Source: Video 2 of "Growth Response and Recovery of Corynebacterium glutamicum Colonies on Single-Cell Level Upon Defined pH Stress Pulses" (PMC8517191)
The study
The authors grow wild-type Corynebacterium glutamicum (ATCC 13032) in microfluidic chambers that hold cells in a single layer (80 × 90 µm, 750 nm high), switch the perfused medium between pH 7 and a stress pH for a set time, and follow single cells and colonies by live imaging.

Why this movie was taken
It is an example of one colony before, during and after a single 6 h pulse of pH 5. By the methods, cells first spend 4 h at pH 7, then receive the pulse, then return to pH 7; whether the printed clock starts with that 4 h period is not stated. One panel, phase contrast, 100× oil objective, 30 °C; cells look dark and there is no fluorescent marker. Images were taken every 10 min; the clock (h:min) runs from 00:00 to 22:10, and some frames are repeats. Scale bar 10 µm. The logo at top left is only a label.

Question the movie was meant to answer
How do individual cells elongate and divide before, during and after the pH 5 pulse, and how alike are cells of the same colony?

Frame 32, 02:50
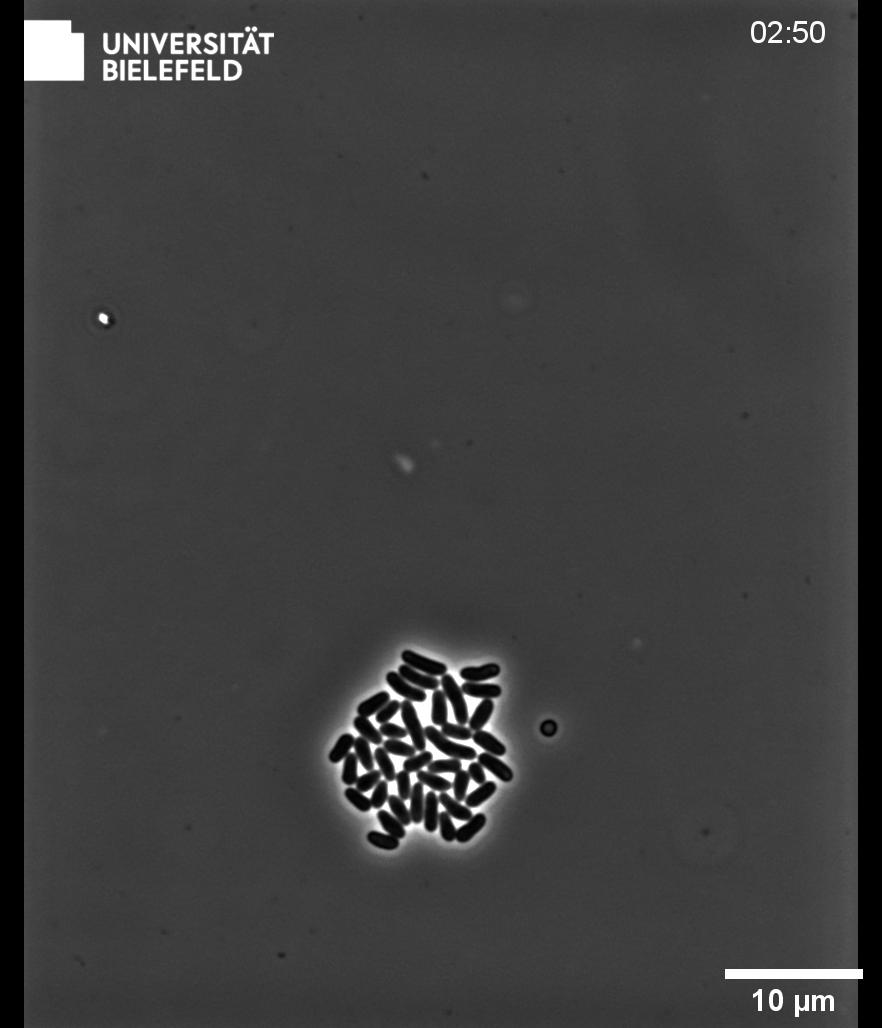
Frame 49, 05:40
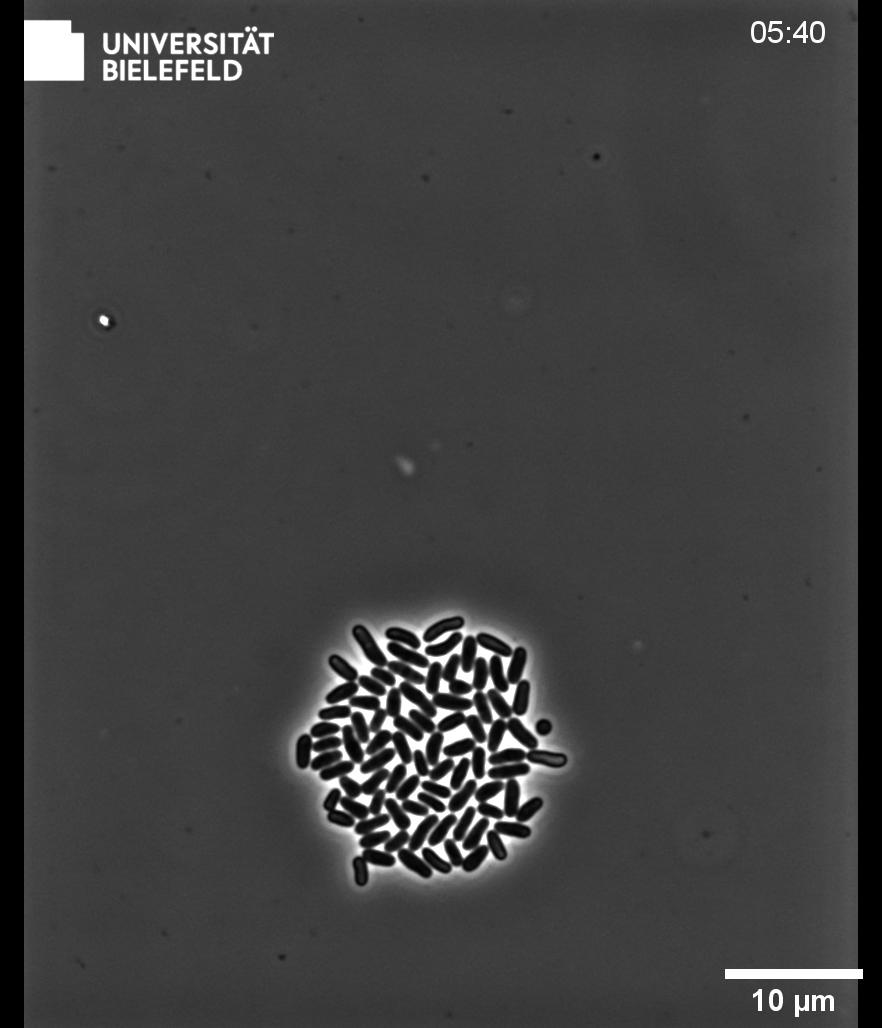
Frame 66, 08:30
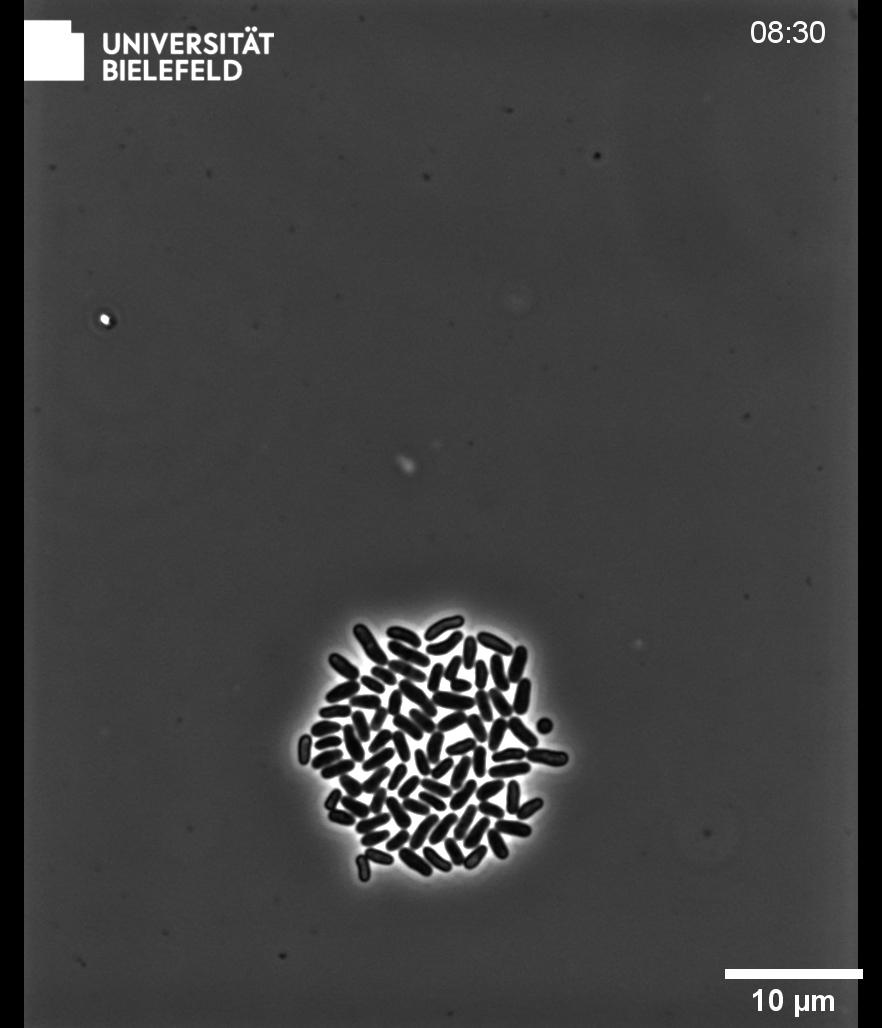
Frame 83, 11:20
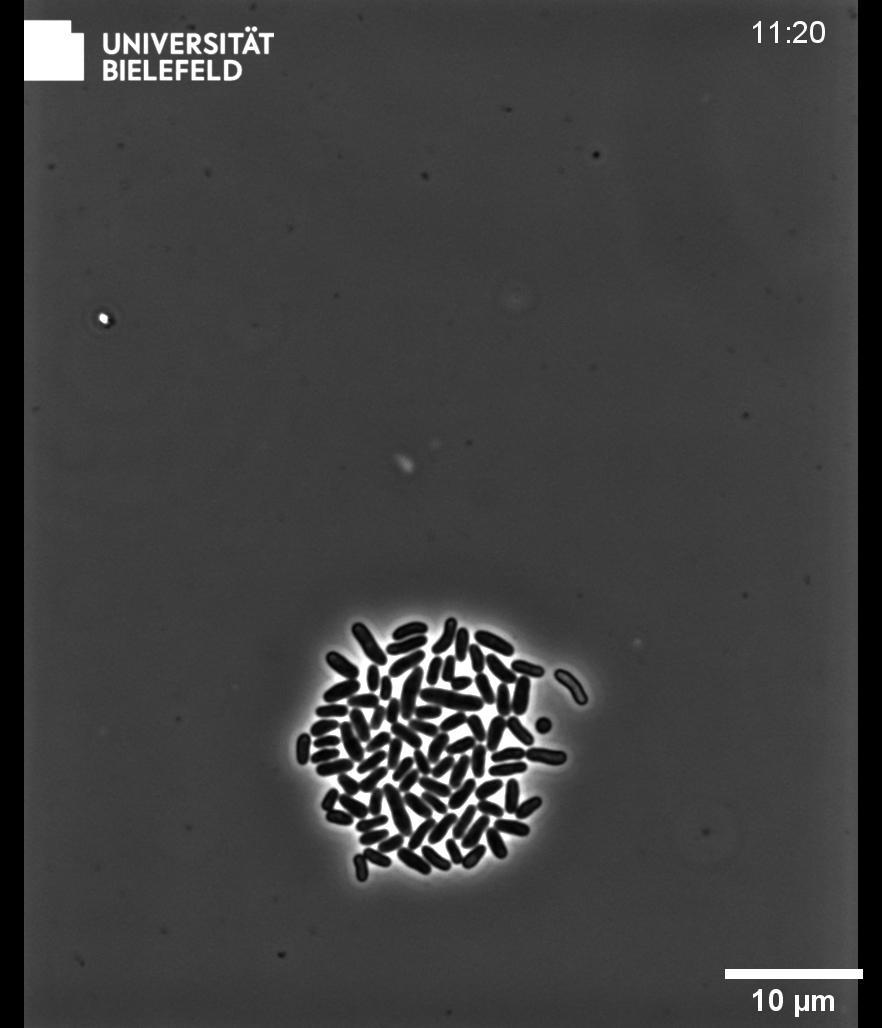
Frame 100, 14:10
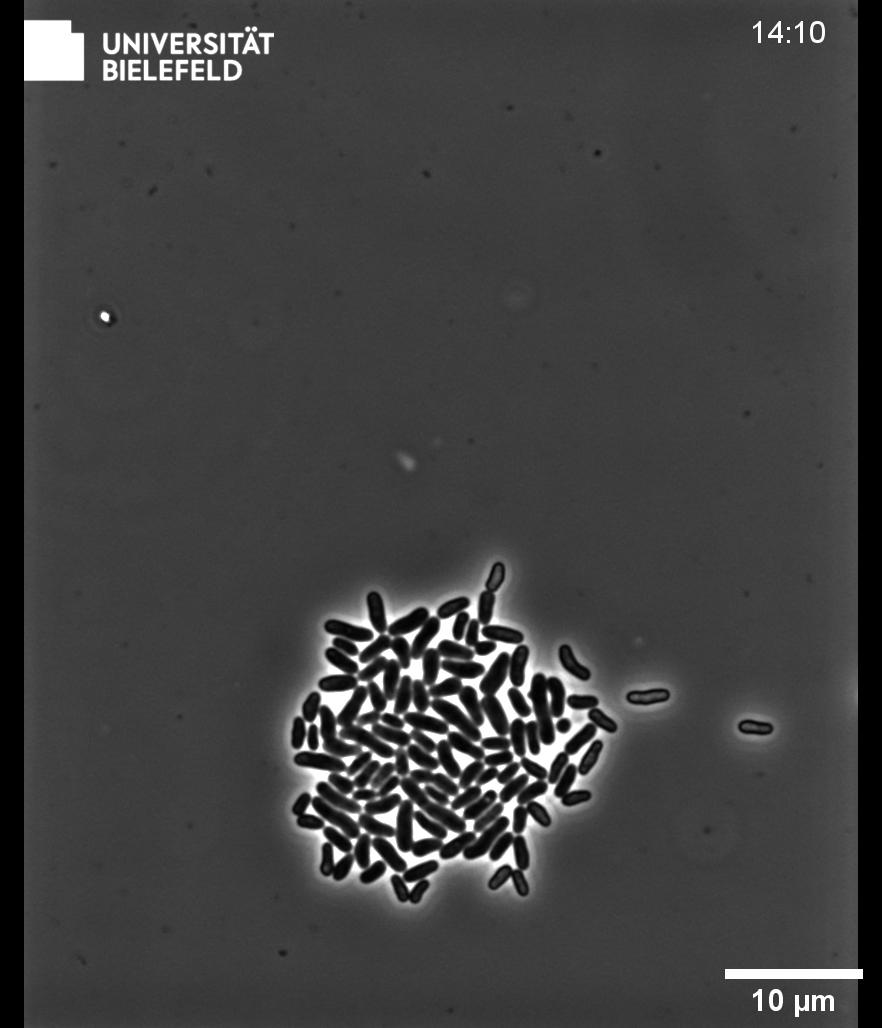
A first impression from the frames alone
Slow growth under acid marks the cells that later recover. Seen: most rods keep their size from 04:10 to 10:00, but a few keep enlarging slowly, and these lead regrowth from 10:10. By the notes' tracing, seven of eight cells that gained over 15% in area during the pulse had grown at least 1.4-fold more by 13:20, against about six of the other 66. Inference: fate is set, or at least readable, during the stress rather than at its end, perhaps because these cells hold internal pH and wall synthesis better. This is one colony, and neighbours may share ancestry.

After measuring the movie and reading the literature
Some cells that creep on under stress restart early
In one bacterial colony stalled for six hours by a harsh pH, most cells stayed the same size or shrank, but four of the six cells that kept clearly enlarging were also among the six that regrew earliest when normal medium returned.

First, what is missing: no independent colony under the same six-hour pulse was available, nothing measures internal pH or wall synthesis, and the pH 10 movie meant as a contrast (Video 4) is the same recording as this one (correlation 0.998 at matching frames). Everything below concerns one Corynebacterium glutamicum colony. Prompt regrowth fits the paper's pH 5 data, not its pH 10 data, so I keep pH 5 with caution.

The first reader proposed that cells which kept enlarging during the stall lead regrowth. With 86 objects tracked, the typical cell held its size or shrank: median ratio 0.976, colony sum 0.935. A few enlarged gradually through the pulse. Cell 22 rose 25-36% and cell 20 18-27%, depending on the size measure, against frame noise of about 2%. The gain is in width as well as length, so part may be swelling.

Of 73 usable cells, six gained more than 10% by threshold and six restarted by 10:50. Four cells are in both sets: 4 of 6 gainers against 2 of 67 others, or 3 of 5 against 3 of 68 with the stricter measure; AUC is about 0.85. These four became the largest regrowing families among accepted tracks.

The evidence against a strict rule is plain. Cells 11 and 51 restarted early without a consistent gain. Cells 58 and 19 enlarged but had not regrown by 13:20, and 24, 29 and 84 regrew with little or no enlargement. For restarts by 12:10 the gradient AUC drops to 0.68, and without the four the correlation is not significant. Regrowth by 13:20 followed in 4 of 5 cells above the reader's 15% cut, against 5 of 65 others; at 15% by gradient it is 2 of 4 against 7 of 66, not significant.

Shared ancestry since 01:30 was not found among the four, and in a pair that separated during the pulse one half widened while the other hardly changed. Older ancestry and local position remain open: the four lie in two adjacent pairs. Video 1, a two-hour pulse, gives only a weak trend (n = 21) with gains near noise, after a contaminated first run without one.

The paper describes immediate growers, calls them possibly preadapted, and says colony area was constant during the pulse; its single-cell traces start at pulse end. Its supplementary images could not be opened. Recovery readable beforehand is known in starved E. coli. What is left as new is creeping growth inside the pulse and its partial link to early restart; the cause is untested.

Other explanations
1. Segmentation or paling artefact: explains 83 and 46 and part of the shrinkage, not 20, 22 and 71, which gradient edges and eye confirm; 66 is weak by gradient (1.04). 0.1.
2. Swelling from damage rather than growth: the width share and cells 58 and 19 (enlarged, not regrown by 13:20) fit; but the leaders also lengthened and then grew fast. 0.3 as contributor; not separable in phase contrast.
3. Neighbour or clonal effect: the four lie in two adjacent pairs (20/22, 71/66). Shared ancestry since 01:30 not found; older ancestry and local environment not excluded. 0.2.
4. Starting size or cell-cycle stage: area and width do not separate the four (p = 0.17, 0.63), though 20 and 22 are among the largest and only four cells were tested. 0.1.
5. Incomplete or early-ending pulse: gain starts within the first hours while most cells are static. 0.05.
6. Wrong label: Videos 2 and 4 are one recording (NCC 0.998). Restart within about an hour of the pulse end suits the paper's pH 5 data (colony lag about 5 h, immediate growers present) far better than pH 10 (colony lag about 16 h). pH 5 about 0.9.
7. Chance with few events: six early restarters in one colony; AUC p about 0.001-0.002, but onset cut and exclusions were my choices. 0.1.

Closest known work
Nearest opened: PMC8517191 (source): same organism, movie and recovery classes, including immediate growers; classes are defined only after the pulse. Left as new: creeping, partly widening enlargement during the pulse and its partial link to early restart, in one colony.
PMC8858994 (opened by passages): E. coli leaving stationary phase has immediate, delayed and non-growers, and the fate of most cells can be read from an image at the shift. Same general idea; differs in species, stress (starvation) and marker (polar aggregates, size), not growth during stress.
PMC4694651 (opened by passages): E. coli at pH 6, old- and new-pole cells differ in division time though cytoplasmic pH is equal; cautions against the internal-pH explanation; constant mild acid, no recovery.
PMC8406257 (abstract only): single-cell internal pH before ampicillin marks persisters; different stress.
PMC13155453 (abstract only): M. smegmatis growth resumption after a growth-arresting inhibitor; within-colony link not checked.
Kim et al. 2018, cited by the source for similar states after antibiotics in E. coli, was not opened.

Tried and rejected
Overlap-based label propagation after the pulse swapped identities, replaced by assignment tracking. Threshold area alone gave false gains (83, 46), so gradient edges were added. First Video 1 run picked up diffraction-ring debris and showed no correlation; redone with contrast filters. My first statement that all of the earliest restarters were gainers was wrong: listing every onset added cells 11 and 51. Starting size and width did not explain the four. Video 4 rejected as replicate or pH control. Supplementary images could not be opened.

